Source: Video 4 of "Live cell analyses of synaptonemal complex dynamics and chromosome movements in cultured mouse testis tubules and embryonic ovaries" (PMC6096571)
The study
The authors made transgenic mice expressing SYCP3, a protein of the chromosome axes (axial/lateral elements of the synaptonemal complex), fused to mCherry, and filmed meiotic prophase nuclei in cultured gonads.

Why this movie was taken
It is a short, fast recording of zygotene oocytes inside a cultured ovary from an embryonic day 16.5 mouse. The two neighbouring nuclei, one above the other, belong to oocytes sharing one cyst. The grey signal is the tagged SYCP3, most likely the N-terminal fusion (mCherry-SYCP3) on a wild-type background, although the caption does not name the transgene. It marks chromosome axes; telomeres give a brighter signal than the rest of the axes. Single confocal plane, one panel, one frame every 3 s, 5 frames, 12 s in total; a clock is printed at top left. Ovaries were kept at 37 °C. No scale bar is shown.

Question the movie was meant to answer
How are the chromosome axes and their ends arranged in the two nuclei, and does that arrangement change over a few seconds?

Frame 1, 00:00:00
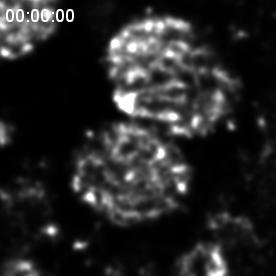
These two oocytes are in zygotene, when each nucleus must bring homologous chromosomes side by side and begin joining them with the synaptonemal complex. SYCP3 helps build the protein axis along each chromosome, so the tagged copy traces axes as threads and telomeres as brighter spots. From other work, meiotic telomeres are tethered to the inner nuclear envelope and coupled through SUN1–KASH5 to cytoplasmic dynein on microtubules, which drags chromosome ends along the envelope. Their transient gathering at one pole, the bouquet, is thought to help homologs meet. Sister cells of a cyst divide incompletely and enter meiosis nearly in step, so the movie can test whether neighbours share an arrangement and whether it shifts within seconds.

The upper oocyte appears to be in a bouquet: a large, intense SYCP3 mass sits against its envelope on the side near its neighbour, and several axes run from it into the nucleus, roughly side by side. The mass is probably many clustered telomeres, though an SYCP3 aggregate cannot be excluded. Other bright spots lie outside it, so clustering may be incomplete. The lower oocyte shows scattered spots, many at its periphery, and short axis segments; a cluster could lie outside this single plane. Motion cannot yet be judged.

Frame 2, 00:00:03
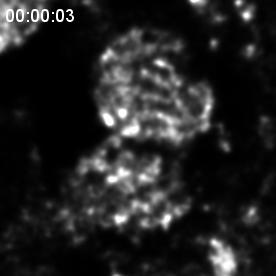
The upper oocyte keeps its polarised, bouquet-like arrangement. Where one intense SYCP3 mass sat, three separate bright bodies now lie near the envelope, still on the side near its neighbour, and several axes still run roughly side by side across the nucleus. This favours several groups of telomeres, or a lobed cluster, over one compact aggregate, though several aggregates remain possible. The nucleus also shows a deep indentation on the flank away from its neighbour.

Whether the cluster actually came apart is doubtful. Both nuclei and signals in surrounding cells changed together, with new spots appearing in neighbouring tissue, so the plane is probably cutting a different depth. Speed alone does not exclude real spreading: if these nuclei are about 10 µm wide, the bright region lengthened by roughly a micrometre, which asks about 0.2 µm/s of each end, against a mean telomere speed of 0.12 µm/s in mouse leptotene/zygotene spermatocytes (PMC4263375). Dynein-driven movement may therefore contribute but cannot be isolated here.

The lower oocyte shows a largely new set of spots and short axis segments, still without one dominant cluster, so a shared bouquet remains unproven.

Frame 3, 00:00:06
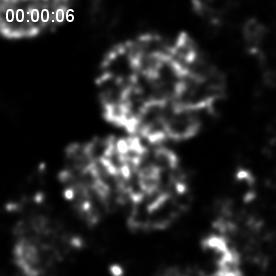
Both oocytes now look polarised toward each other, which would fit bouquets sharing an orientation within the cyst. In the lower oocyte, several intense SYCP3 bodies, probably groups of telomeres, crowd the side facing its sister, with short axes extending inward from them. Its clustering is incomplete: bright spots remain far from this pole, and a lone axis segment lies on the opposite side. That opposite side is also deeply notched, so the nucleus looks two-lobed; the envelope may be folded there, or a second nucleus may overlap it.

The upper oocyte keeps its intense SYCP3 region at the same pole for a third frame, now as a nearly continuous band. Its axes look more curved and crossing than parallel, and the indentation on its flank is no longer seen.

The lower cluster probably did not assemble in 3 s. A rounded body and other signals absent 3 s ago appear in nearby cells, so the plane most likely shifted again, and the earlier impression of a scattered lower nucleus may reflect depth. Yet an irregular bright structure beside the pair is still recognisable while both nuclear interiors look renewed, so chromosome movement may add to the change. In zebrafish nests, the bouquet's centrosome lies where the cytoplasmic bridge joins sisters (PMC4704784); similar microtubule-based polarity could operate here, but neither structure is labelled.

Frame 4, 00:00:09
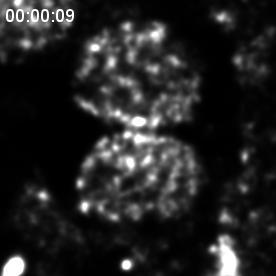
The two oocytes have shifted relative to each other. Three seconds ago their nuclei were offset sideways by about a quarter of a nuclear diameter; the upper has now moved one way and the lower the other, so they face almost squarely. Sideways drift of the whole tissue cannot do this, since it would carry both together. Sliding or rolling of neighbouring cells could, and so could a change of depth through a tilted pair. The lower nucleus's notch is no longer seen.

The facing signal survives this. The upper oocyte has one intense SYCP3 body flanked by smaller ones along its envelope, and the lower oocyte has its own bright body almost directly opposite, a thin, darker gap mostly separating them. The signal therefore probably belongs to both nuclei, strengthening the case for facing bouquets. Clustering remains incomplete: strong spots lie at the far sides of both, and the upper oocyte's facing half is hardly brighter overall than its far half.

The upper axes, threads 3 s ago, now appear mostly as spots and short pieces. The axes are unlikely to have disassembled so quickly; more probably the plane crosses them at another angle or depth. In the lower oocyte, several faint axes run roughly side by side away from the facing pole, as a bouquet would predict. Telomere speed still cannot be read.

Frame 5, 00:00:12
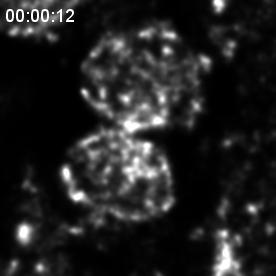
The upper oocyte still holds its strongest SYCP3 signal at the pole facing its sister, now two bright bodies joined by a band along the envelope. Having lasted through all five frames, this cluster is strong evidence for a bouquet. An axis lying along the envelope on one flank also seems to persist from 3 s ago, slightly displaced.

The lower oocyte no longer has a dominant body against the envelope opposite that pole, but it has not lost its polarity: SYCP3 signal in its sister-facing half is still nearly twice as bright as in the far half, as in the two frames before. Much of it is now a branched patch inside the nuclear outline, perhaps overlapping axes seen beneath a cluster, or an aggregate. Two spots at its far flank, linked by a thread along the envelope, may be one axis with attached ends. Facing bouquets therefore remain the likelier reading, though its telomere cluster is not resolved here.

The lower nucleus looks narrower, and the pair has regained most of its earlier sideways offset, again by moving in opposite directions. Because surrounding cells changed as well, depth change probably contributes, together with real movement of the nuclei or their chromosomes; these 12 s cannot give telomere speed.

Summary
Zygotene oocytes must align homologous chromosomes and begin joining them with the synaptonemal complex. From other work, dynein on cytoplasmic microtubules pulls envelope-attached telomeres through SUN1–KASH5, and their gathering into a bouquet probably helps homologs meet. Here, tagged SYCP3 traces axes and brighter spots that are probably telomeres.

The upper oocyte keeps intense SYCP3 on the side near its sister throughout: one mass at 00:00:00, three bodies at 00:00:03, a band at 00:00:06, a main body with smaller ones at 00:00:09, and two joined bodies at 00:00:12. Roughly parallel axes accompany it at 00:00:00–00:00:03, supporting a bouquet, though an incomplete one. The lower oocyte has scattered spots at first; from 00:00:06 to 00:00:12 its sister-facing half is nearly twice as bright as its far half, with bodies at the facing envelope until 00:00:09 and a branched interior patch at 00:00:12.

The nuclei change at every step. New and vanishing signals in surrounding cells point to changes in depth, but the two nuclei also shift in opposite directions at 00:00:09 and back at 00:00:12, which sideways drift of the whole tissue cannot explain. Neither cluster formation, cluster breakup nor axis disassembly is established.

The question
The movie answers partly. The upper oocyte has a polarised cluster, probably of telomeres, near its sister in all five frames, with axes extending from that region at 00:00:00 and 00:00:03. The lower oocyte's signal is skewed toward its sister from 00:00:06 onward, so facing bouquets are likely but not proven. The study's companion recording of three zygotene oocytes in one cyst fits this: axes repeatedly radiate from where the nuclei meet, over 2 min.

The visible pattern changes within every 3 s, yet the upper oocyte's cluster stays on the same side for 12 s. In mouse spermatocytes, bouquet telomeres move less than unclustered ones in the same nucleus, and rotation is largely suppressed (PMC4263375), so a steady pole beside changing axes is plausible. One shifting plane cannot separate chromosome movement from changing depth. Only one flank axis seems traceable, at 00:00:09–00:00:12.

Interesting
1. The upper oocyte's cluster stays on the side facing its sister, and the lower oocyte's signal leans back toward it. This could mean that cyst polarity, perhaps a centrosome near an intercellular bridge as in zebrafish (PMC4704784), orients the bouquet. Persistence: fairly sure; cause: speculative. Test: image centrosomes, TEX14-positive bridges and telomeres in 3D across many cysts, comparing angles with chance.

2. Nuclear outlines seem to deform: the upper is indented at 00:00:03 but not at 00:00:06, and the lower is deeply notched at 00:00:06 but not at 00:00:09. Cytoskeletal forces could do this; in mouse spermatocytes nuclear shape oscillation depends mainly on actin and less on microtubules (PMC4263375). Changing depth or an overlapping nucleus could look the same. Low confidence. Test: fast volumes with an envelope marker, with and without actin or microtubule depolymerisation.

3. An intense, irregular signal recurs near the lower oocyte in every frame, without resolved axes. It could be a degenerating oocyte, since many fetal oocytes die, an SYCP3-rich aggregate or autofluorescence. Its presence is clear; its identity is not. Test: stain for DDX4, cleaved PARP and endogenous SYCP3, and image non-transgenic ovaries as a control.

